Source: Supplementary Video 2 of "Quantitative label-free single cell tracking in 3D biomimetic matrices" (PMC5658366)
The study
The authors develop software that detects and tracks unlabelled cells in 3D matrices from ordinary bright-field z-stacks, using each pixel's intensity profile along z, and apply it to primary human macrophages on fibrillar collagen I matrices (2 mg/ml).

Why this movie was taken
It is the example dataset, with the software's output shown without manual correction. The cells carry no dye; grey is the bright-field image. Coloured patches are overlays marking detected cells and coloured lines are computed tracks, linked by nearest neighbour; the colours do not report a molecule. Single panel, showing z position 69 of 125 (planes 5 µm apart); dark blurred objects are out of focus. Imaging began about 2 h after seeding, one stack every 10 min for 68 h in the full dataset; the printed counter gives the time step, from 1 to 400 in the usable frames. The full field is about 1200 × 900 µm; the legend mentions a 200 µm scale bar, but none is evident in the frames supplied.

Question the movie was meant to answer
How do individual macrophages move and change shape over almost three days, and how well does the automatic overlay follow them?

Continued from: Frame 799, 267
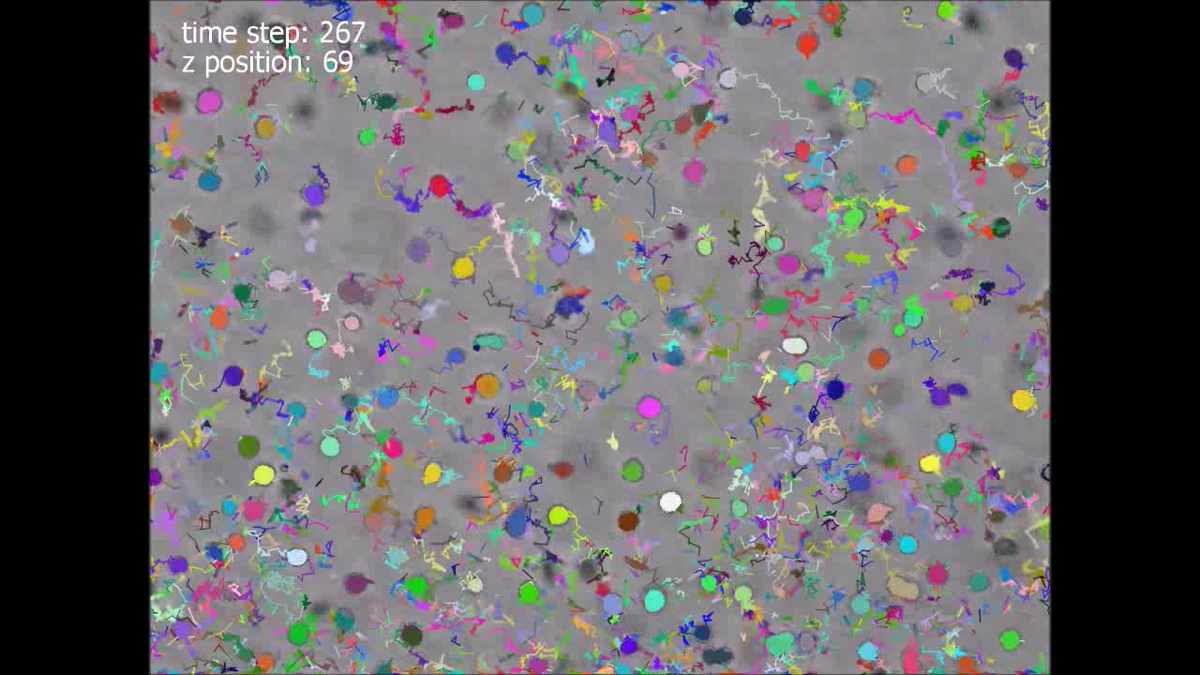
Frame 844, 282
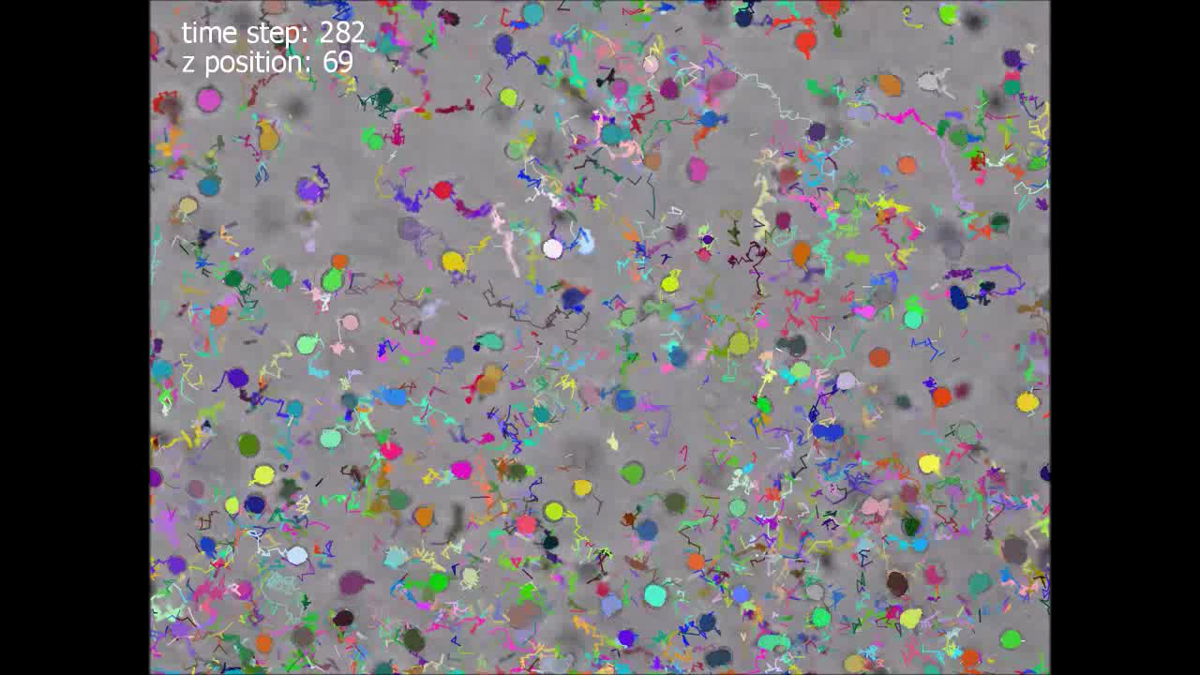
The macrophages keep breaking and remaking contacts, and one pair travels while joined. Right of mid-field, two small touching cells turn about each other and shift about 35 µm in 2.5 h while their round neighbours stay put. Adhesion or entanglement could hold them together as each pulls. Midway they are briefly labelled as two separate cells, before one patch covers both again, so a one-patch label does not mean fusion.

Other contacts are shorter. At lower right, a large multi-lobed clump forms and disperses within about 80 min. At lower left, a lobed group lasts over an hour, then gives way to distinct round bodies. Near the right edge, a two-lobed group resolves into a stationary round cell and a defocused neighbour, again favouring visitors over division.

Left of mid-field, probably one cell jumps about 40 µm within 20 min and then stops. Its colour changes at the jump, but an isolated static cell is recoloured too, so speed is only one cause of lost identity.

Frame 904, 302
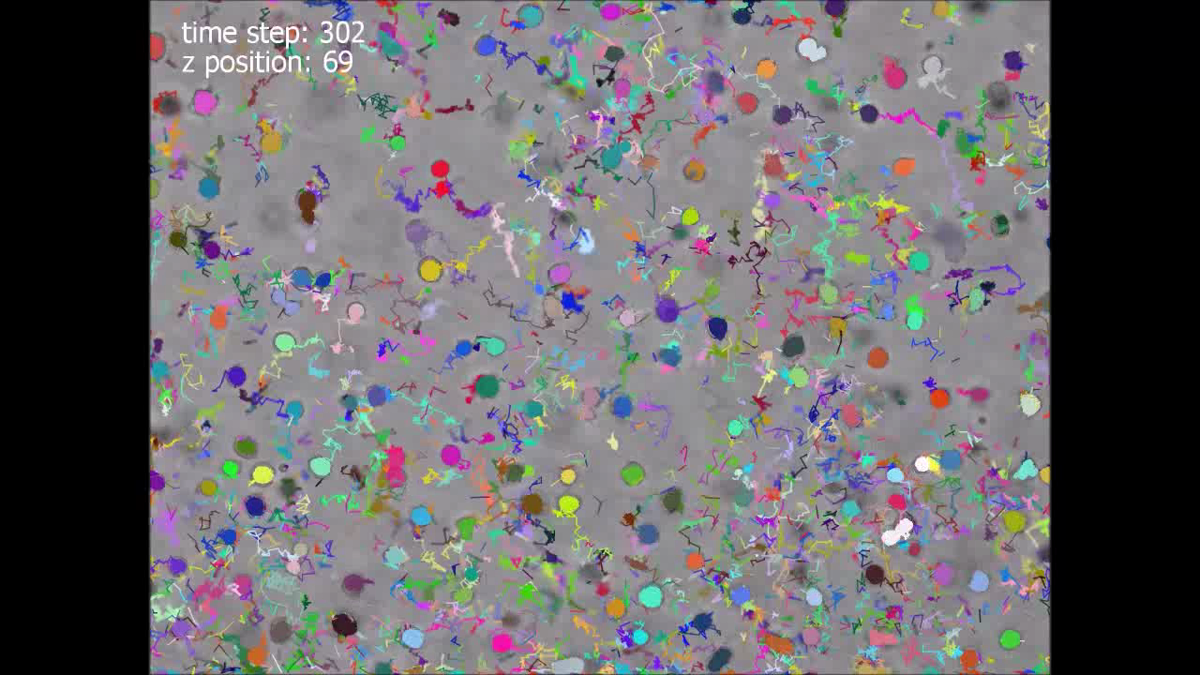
The macrophages still make and break contacts, and crowding recurs where it dissolved before. At lower right, several cells merge into a lobed clump that stays together for at least 100 min while lengthening and rearranging; within 40 min it is mostly gone, yet a new two-lobed group then stands nearby. Local attraction or easily crossed matrix could draw cells back, but chance meetings in a crowded area would suffice.

The travelling pair pivots with little net shift for about 2 h, then appears as one ovoid patch and is recoloured. One member may have left the plane, or both may be stacked.

Left of mid-field, a round cell stays put for over 2 h, then moves about 28 µm within roughly 70 min. The patch left behind is probably its own dense track rather than a daughter cell. Another creeps about 30 µm over 3.3 h, so not all movement is abrupt. Elsewhere, a static cell changes overlay colour when a neighbour arrives, again showing contact disrupting identity.

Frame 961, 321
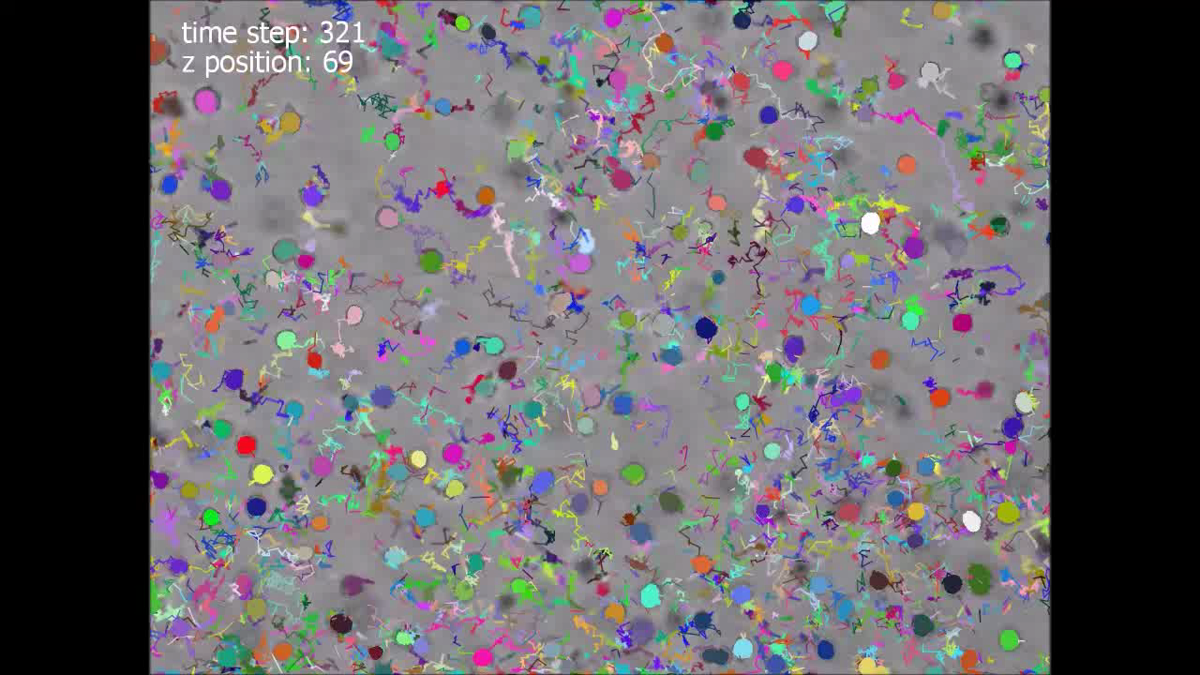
The macrophages gather and scatter again at lower right, while one neighbour makes a long stop-and-go run. There, a two-lobed group and nearby cells merge into a large multi-lobed patch that persists for at least 30 min. It then breaks up, and several separate round cells occupy the area by the end, again suggesting brief, reversible contact.

Just above, a round cell leaves a static neighbour and travels roughly 90 µm in about 3 h, almost halting midway for more than 30 min. Cells around it hold position, so it is probably pulling itself through a stable gel. At the start, the neighbour's label seems to jump about 25 µm to the cell that stayed, while the mover gets a new label: a probable identity swap between close neighbours, which would add false displacement.

The travelling pair reappears as two lobes for about 2 h, is then labelled several times as two touching cells, and ends two-lobed under one label. This favours earlier stacking over one member having left, and shows two separate bodies in contact rather than one fused or stretched cell.

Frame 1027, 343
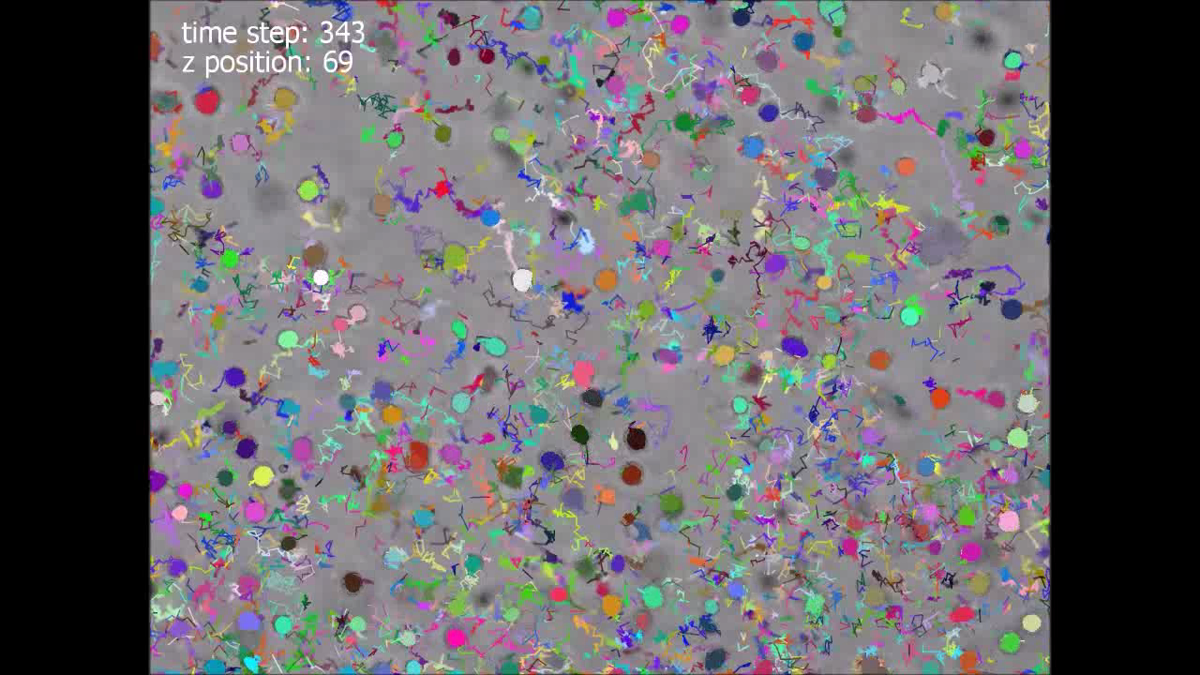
The macrophages still combine pauses with active movement, and the travelling pair now loses its distinct identity. Its two small round members move about 50 µm in 80 min side by side while larger neighbours stay put. A third small cell then reaches them; the three share a lobed patch for about an hour, and afterwards appear as three separate round bodies. The contact was therefore long but probably reversible, and which body is which cannot be recovered.

Right of mid-field, one round cell barely moves for about 40 min, then advances most of a roughly 50 µm net shift over 2 h and slows. The round cell ahead of it holds position, so traction on a stable gel is likelier than drift. Both are recoloured at about the same time, though only one is moving.

Beside them, probably one cell swings toward the static cell and returns to within about 15 µm of its start, as if repolarising. Net displacement would miss most of that path.

Just above, a visitor apparently merges with a static cell's patch. The original label ends on the outer body and the body at the old site is relabelled: a probable identity swap, with division less likely.

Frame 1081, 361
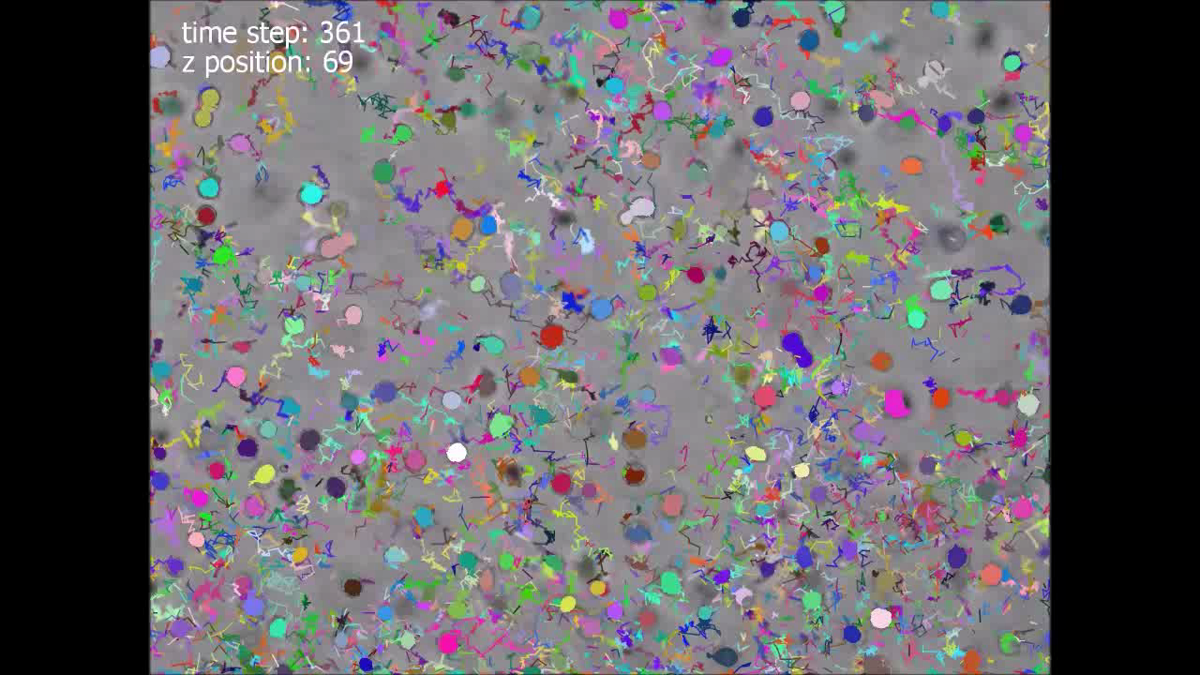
The macrophages still pause and step, and a long-stationary cell now acquires a partner. Right of mid-field, a large round macrophage that has held its site while the travelling pair moved past varies between compact and slightly lobed. Late in the interval a small round body touches its lower side and becomes a clear second lobe under the same label. The small body may be one that had been hovering just below for hours. Such contact, formed by an arriving mobile cell, is likelier than division.

Just right of the midline, probably the same round cell makes a brief sideways excursion, returns, hovers, then moves about 50 µm in roughly an hour and nearly stops, as if it had repolarised into a passable pore. Two round cells, one above the other nearby, hold position throughout, again arguing against gel drift. The upper one is recoloured at least twice while static, so a change of label does not by itself imply movement or contact.

Just below the new pair, an enlarged patch lasts about 1.5 h, develops a tail, then resolves into a focused round cell and a defocused body about 40 µm apart. The tail was therefore probably a neighbour rather than a trailing rear; late division is less likely.

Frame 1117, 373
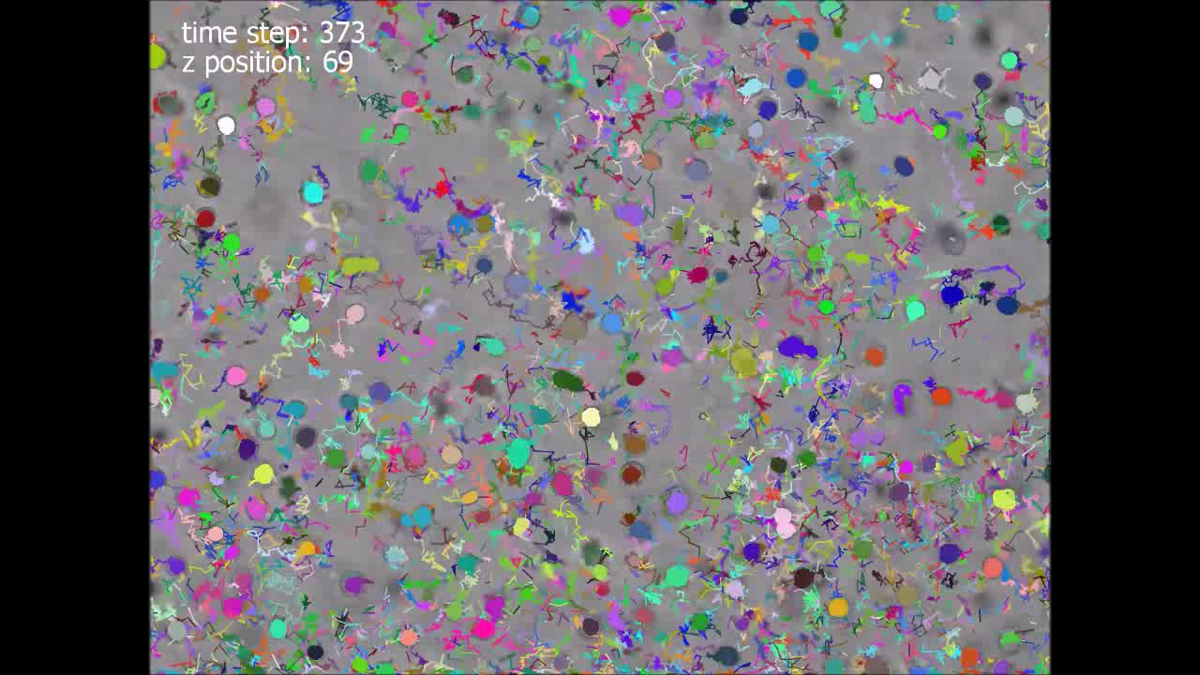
The macrophages keep meeting and parting, and several bouts end against a neighbour. Just below the joined pair, a round cell is still for at least 20 min, then apparently joins a defocused neighbour 50–55 µm away; the two share a patch, resolve briefly, then merge again. Left of midline, one round cell nears another in small steps until a single elongated patch covers the site, and one nearby looks stretched, then two-lobed, beside a blurred cell. Such elongation is probably overlap at different depths, so patch shape alone is weak evidence of migratory stretching.

The joined pair turns by roughly 45° with little net shift, keeping its label, as expected if its members pivot on a lasting contact. By contrast, the two-lobed patch at upper left resolves within 20 min into cells that end about 40 µm apart.

A round cell just left of midline hovers for about an hour, steps some 50 µm in 20 min, then partly retraces its path, probably by repolarising. The stacked round pair nearby stays put, again arguing against gel drift.

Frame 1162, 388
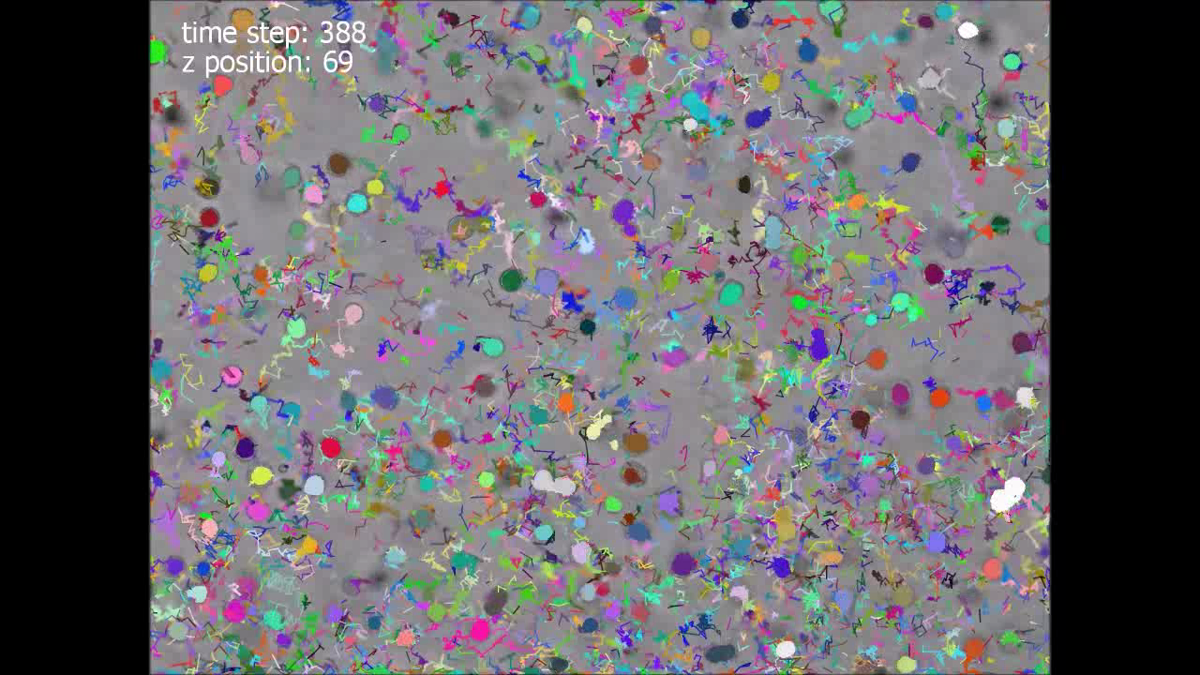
The macrophages still move in bouts, and the joined pair swings without separating. Near the midline, probably one round cell drifts, then advances steadily, covering most of a roughly 65 µm shift within about 100 min before slowing; it is relabelled repeatedly. To its right, another apparently waits about 30 min, shifts some 50 µm in 20 min, creeps further and settles. That burst is unusually fast, so a cell arriving from another depth is an alternative. The stacked round pair stays put, again arguing against gel drift.

The joined pair turns from roughly side by side to one above the other, shifting only about 25 µm, so its contact survives pivoting. Its label changes briefly, then returns.

Other contacts are shorter: at lower right a two-lobed group lasts about an hour and disperses. Near the right edge, a static cell becomes two-lobed within 20 min, and left of the stacked pair, two neighbours merge into one patch almost in place. Arrival or overlap is likelier than division.

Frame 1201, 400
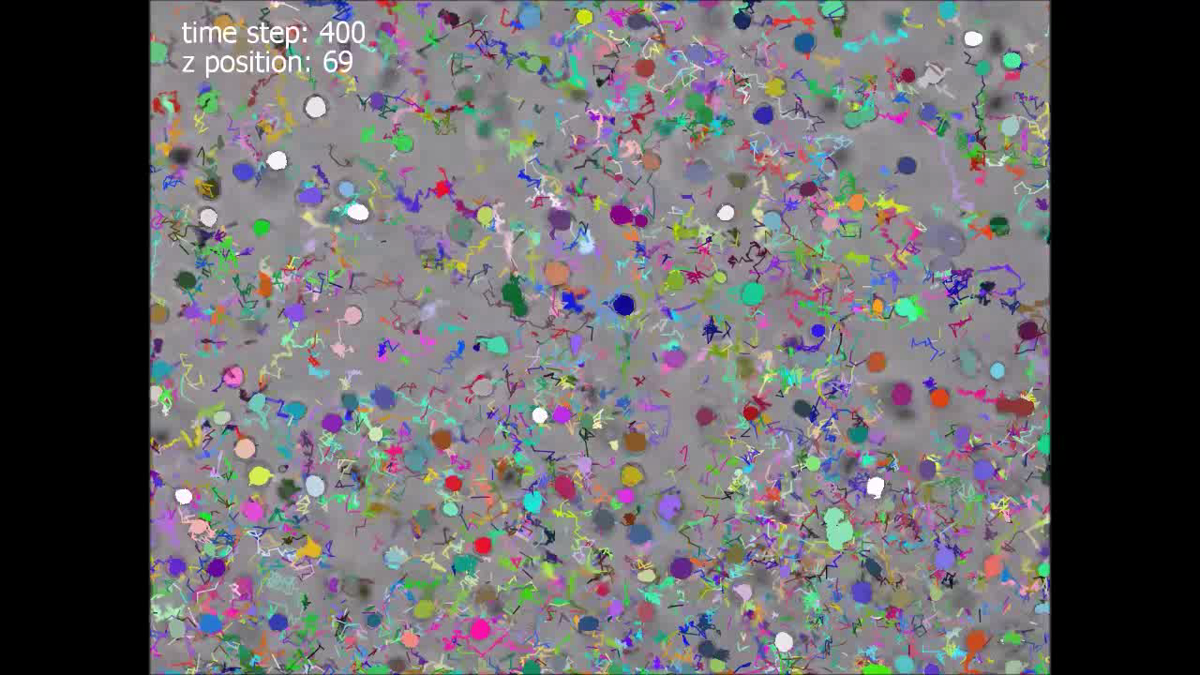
After almost three days in collagen, the macrophages still migrate in bouts, so the population has not simply arrested. At upper left, one round cell travels about 75–80 µm in 2 h without obvious stretching, quickest in the first hour and nearly stopped at the end. Sustained directional movement is therefore possible, probably with weak adhesion through passable pores. It is relabelled three times, splitting one run. The stacked round pair stays put, as does another round pair at right, again arguing against gel drift.

The joined pair swings back toward side by side for at least 40 min, then both lobes blur. It ends with one small round body in focus and a dark defocused body about 40 µm away. The contact has probably opened as the cells changed depth, though which body was which partner is uncertain.

Elsewhere contacts remain reversible: a touching pair left of the stacked cells resolves into bodies about 45 µm apart, while right-edge cells merge, disperse and partly merge again. The software detects many bodies well, but contact and relabelling still fragment individual histories.

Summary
Macrophages presumably move by pushing out actin-driven protrusions, gaining traction on collagen or wedging into its pores, and contracting to bring the body forward. About 2 h after seeding (clock 1), most are compact, but several are elongated or bear thin processes. By clock 51 (about 8 h later), some wander tens of micrometres while others barely move. From then to clock 400 (about 66 h), movers mostly alternate pauses with bouts, commonly 30–70 µm over half an hour to a few hours. Longer runs occur: about 95 µm in under 2 h by clock 181, and roughly 100 µm in 30 min before clock 152. That fastest run ended on a long-static elongated body, which was gone once the cell moved away, so it may have been engulfed. Hourly displacement shows no decline (median about 5 µm), and static neighbours argue against gel drift. Most in-focus bodies look round throughout, so bouts do not require obvious elongation; some apparent stretching was overlapping cells. Contacts last from tens of minutes to many hours: the upper-right clump loosens by clock 267, and a small pair travels joined before mixing with a third cell by clock 343. These behaviours fit low-adhesion amoeboid movement, which in macrophages is typical of porous matrices (PMC4594015), but adhesion and proteolysis were not measured.

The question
The movie answers this partly. It clearly shows that motility is uneven and intermittent: clocks 51 and 99 show movers beside static cells, and clock 400 shows bouts continuing. Shape is less clear. Patch elongation stays about constant, but overlays hide edges and one plane cannot separate stretching from overlap.

The overlay finds many focused bodies, yet follows identity only moderately. Some bouts keep one label (225, 267), while others are split (130, 181, 400). Clocks 152, 321 and 343 show probable identity swaps, and clock 181 shows a false rectangular patch. Broken tracks shorten paths; swaps add false displacement or, at clock 152, hide a real run.

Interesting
1. Some sites hold a round cell almost unmoved from clock 1 to 400, including one right of mid-field and one at upper left. These macrophages may be trapped, quiescent or dead. The immobility is fairly certain, continuous identity less so, and the cause unknown. The static elongated body reached by a fast macrophage hints that some immobile bodies are dead and can be cleared; its disappearance is clear, engulfment only probable. Live viability and phagosome dyes, with collagen reflection imaging of local pores, would separate these.

2. Some pairs and clumps rearrange for hours and recruit new members, which could mean regulated adhesion or shared matrix defects. Prolonged proximity is clear; true contact is only likely. Sparse two-colour membrane labelling in 3D, with integrin or cadherin blockade, would test adhesion; a nuclear label would exclude division.

3. Round, in-focus bodies rise by about half between the first hours and the end, suggesting that cells gather near this depth. Vertical migration is likelier than division but not shown, and detection among dense tracks is imperfect. Counting all planes over time, with a nuclear or proliferation label, would decide.

